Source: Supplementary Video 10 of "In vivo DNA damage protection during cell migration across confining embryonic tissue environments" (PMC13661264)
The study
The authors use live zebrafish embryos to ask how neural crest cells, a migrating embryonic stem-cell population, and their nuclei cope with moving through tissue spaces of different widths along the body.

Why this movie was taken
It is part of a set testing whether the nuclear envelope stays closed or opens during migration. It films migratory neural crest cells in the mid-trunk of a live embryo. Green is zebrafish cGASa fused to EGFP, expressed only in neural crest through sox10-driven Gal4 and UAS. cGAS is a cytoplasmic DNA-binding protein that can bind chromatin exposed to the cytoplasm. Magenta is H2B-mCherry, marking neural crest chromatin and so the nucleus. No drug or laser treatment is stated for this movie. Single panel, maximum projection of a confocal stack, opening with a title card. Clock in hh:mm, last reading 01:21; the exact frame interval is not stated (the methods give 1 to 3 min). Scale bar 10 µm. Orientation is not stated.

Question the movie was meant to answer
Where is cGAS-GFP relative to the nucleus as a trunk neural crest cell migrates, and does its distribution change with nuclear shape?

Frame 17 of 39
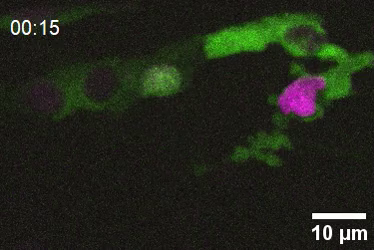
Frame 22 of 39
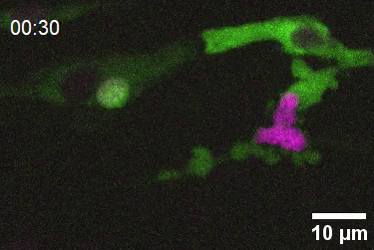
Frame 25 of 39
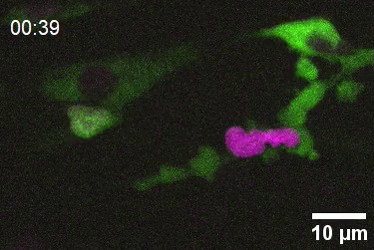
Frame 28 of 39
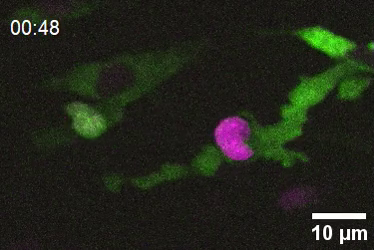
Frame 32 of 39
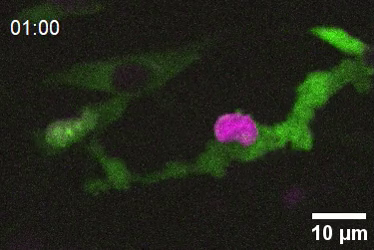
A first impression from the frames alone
Repeated extreme nuclear remodelling without lasting cGAS capture. Seen: within 81 minutes one nucleus becomes a dumbbell, a fingered form, a T, a waisted rod about 14 µm long, a bean, a dumbbell again and a fingered rod. No cGAS focus or cap persists between frames. Known: confinement ruptures nuclei of some cultured cancer and immune cells. Inference: the envelope or lamina of this crest cell may be unusually compliant, or may hold folded membrane in reserve, so that large shape change does not create enough tension to open it. The cGAS-positive cell shows that the reporter can label chromatin in this tissue.

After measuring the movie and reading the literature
Nucleus contorts repeatedly without lasting rupture signal
In a live fish embryo the nucleus of one migrating cell is squeezed through a string of extreme shapes in 81 minutes without lasting capture of a sensor that marks broken nuclei, as the source paper already reports.

Neural crest cells in the zebrafish trunk crawl through gaps narrower than their nuclei. The first reader noticed that one nucleus is contorted over and over, yet the rupture sensor cGAS never settles on it. For that one cell it is true. Over 28 frames the nucleus passes from dumbbell to fingers, T, 14.6 µm rod, bean, dumbbell and fingered rod. Circularity ranges from 0.44 to 0.80, and the last dumbbell forms within one 3 min step.

What speaks against it comes first. In 1 of 28 frames, at 01:03, a green rim appears on the rear lobe. Its peak (172) slightly exceeds the brightest adjacent cytoplasm (165), and it is gone 3 min later. The image is a maximum projection, so overlapping cytoplasm is the likeliest cause, but without z data this is inference. cGAS foci at ruptures are described as stable in mammalian cells and nuclear cGAS barely moves, which argues against a true rupture.

In the other 27 frames at most 1% of the core is bright, and in all 28 its median stays at 31-42 units, near the background of 27. The same kind of measurement finds the neighbouring cGAS-positive nucleus (core 106-139, cytoplasm 52-67). That neighbour is positive from the first frame for unknown reasons, so the claim cannot be widened to all crest cells.

Nuclei deform in three of three other movies opened. One nls-emGFP nucleus keeps its signal while circularity falls from 0.84 to 0.44, and one BAF nucleus shows no concentration that follows shape. Both are weak tests: the first is near saturation and the second lacks a visible positive.

The source paper says all this. Its abstract reports extreme deformation without envelope rupture, and its Results cite this movie for absent cGAS recruitment alongside a laser-rupture control. It also tests mechanism: LaminB2 falls, knockdown slightly shortens deformations, and sustained expression leaves nuclei distorted. Referees accepted the lack of rupture but thought LaminB2's role subtle, and soft surrounding tissue remains an alternative. The compliance inference is therefore partly supported by the paper, and the folded-membrane reserve is untested.

The nearest independent paper opened, PMC12933115, shows in cultured cells that benign nuclei resist rupture better and that LaminB2 loss prevents it. Nothing in the main claim is new. Extended Data Fig. 4 could not be opened.

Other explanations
1) Small or quickly repaired ruptures below detection (about 12%). For: 3 min sampling, maximum projection, frame-33 rim signal with peak 172 against 165 in adjacent cytoplasm, about 5% nls leakage. Against: gone in the next frame, whereas GFP-cGas is described as forming stable foci and nuclear cGAS as nearly immobile, both in mammalian cells; SEM intact in the paper.
2) For frame 33 alone: bright rear cytoplasm over or beside the lobe in projection (about 75%). For: it is continuous with the bright trailing cytoplasm, extends outside the chromatin mask, and is within the cytoplasm's range in frame 32 (max 183). Against: slightly brighter than adjacent cytoplasm in its own frame; no z data.
3) Reporter or display too weak to show rupture in this cell (about 3%). For: bright magenta and colour compression. Against: cytoplasm labelled, frame-33 green visible over bright H2B, neighbour positive, paper's laser control.
4) Soft surrounding tissue rather than a special nucleus; raised by referees. Not separable here and compatible with the best explanation.
5) The neighbour, positive from the first frame, as a ruptured crest nucleus. It shows that not every nucleus in view is cGAS-free, so no claim is made about all crest cells. Earlier rupture, trapping at mitotic exit, nuclear cGAS or a sick cell cannot be told apart.

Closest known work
PMC13661264 (source, opened): same movie and same conclusion, with controls; nothing of the main claim is left as new. 
PMC12933115 (opened, passages): nearest independent paper; GFP-cGas in benign and cancer cells confined to 3 µm, cancer cells more fragile, LaminB2 or LBR knockdown nearly abolishes rupture. Same reporter logic and LaminB2 link; in vitro, human. 
PMC9617480 (opened, passages): BAF, lamin C and cGAS at laser or compression ruptures in mouse fibroblasts; nuclear cGAS immobile. Not migration. 
PMC7529418, PMC9376816, PMC8928808 (abstracts only, not opened): rupture in lamin deficiency; nuclei bypassing obstacles without rupture; lamin-B dilution at high curvature favouring rupture.

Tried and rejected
Frame-33 green as rupture: unlikely but not excluded, being one frame and next to bright cytoplasm, though its peak slightly exceeds that cytoplasm. Projected area change (37-51 µm2) and integrated H2B rise of about 1.3-fold over frames 32-34 as envelope unfolding: not usable from a maximum projection. Repeated or spliced data frames: none. First neighbour segmentation failed (threshold too high) and was redone. Video 7 is near display saturation, so a 5% leak cannot be tested. BAF panel: bright early frames (mean up to 243) may hide foci, and no BAF-positive nucleus was available to validate the measure, so its negative is weak.

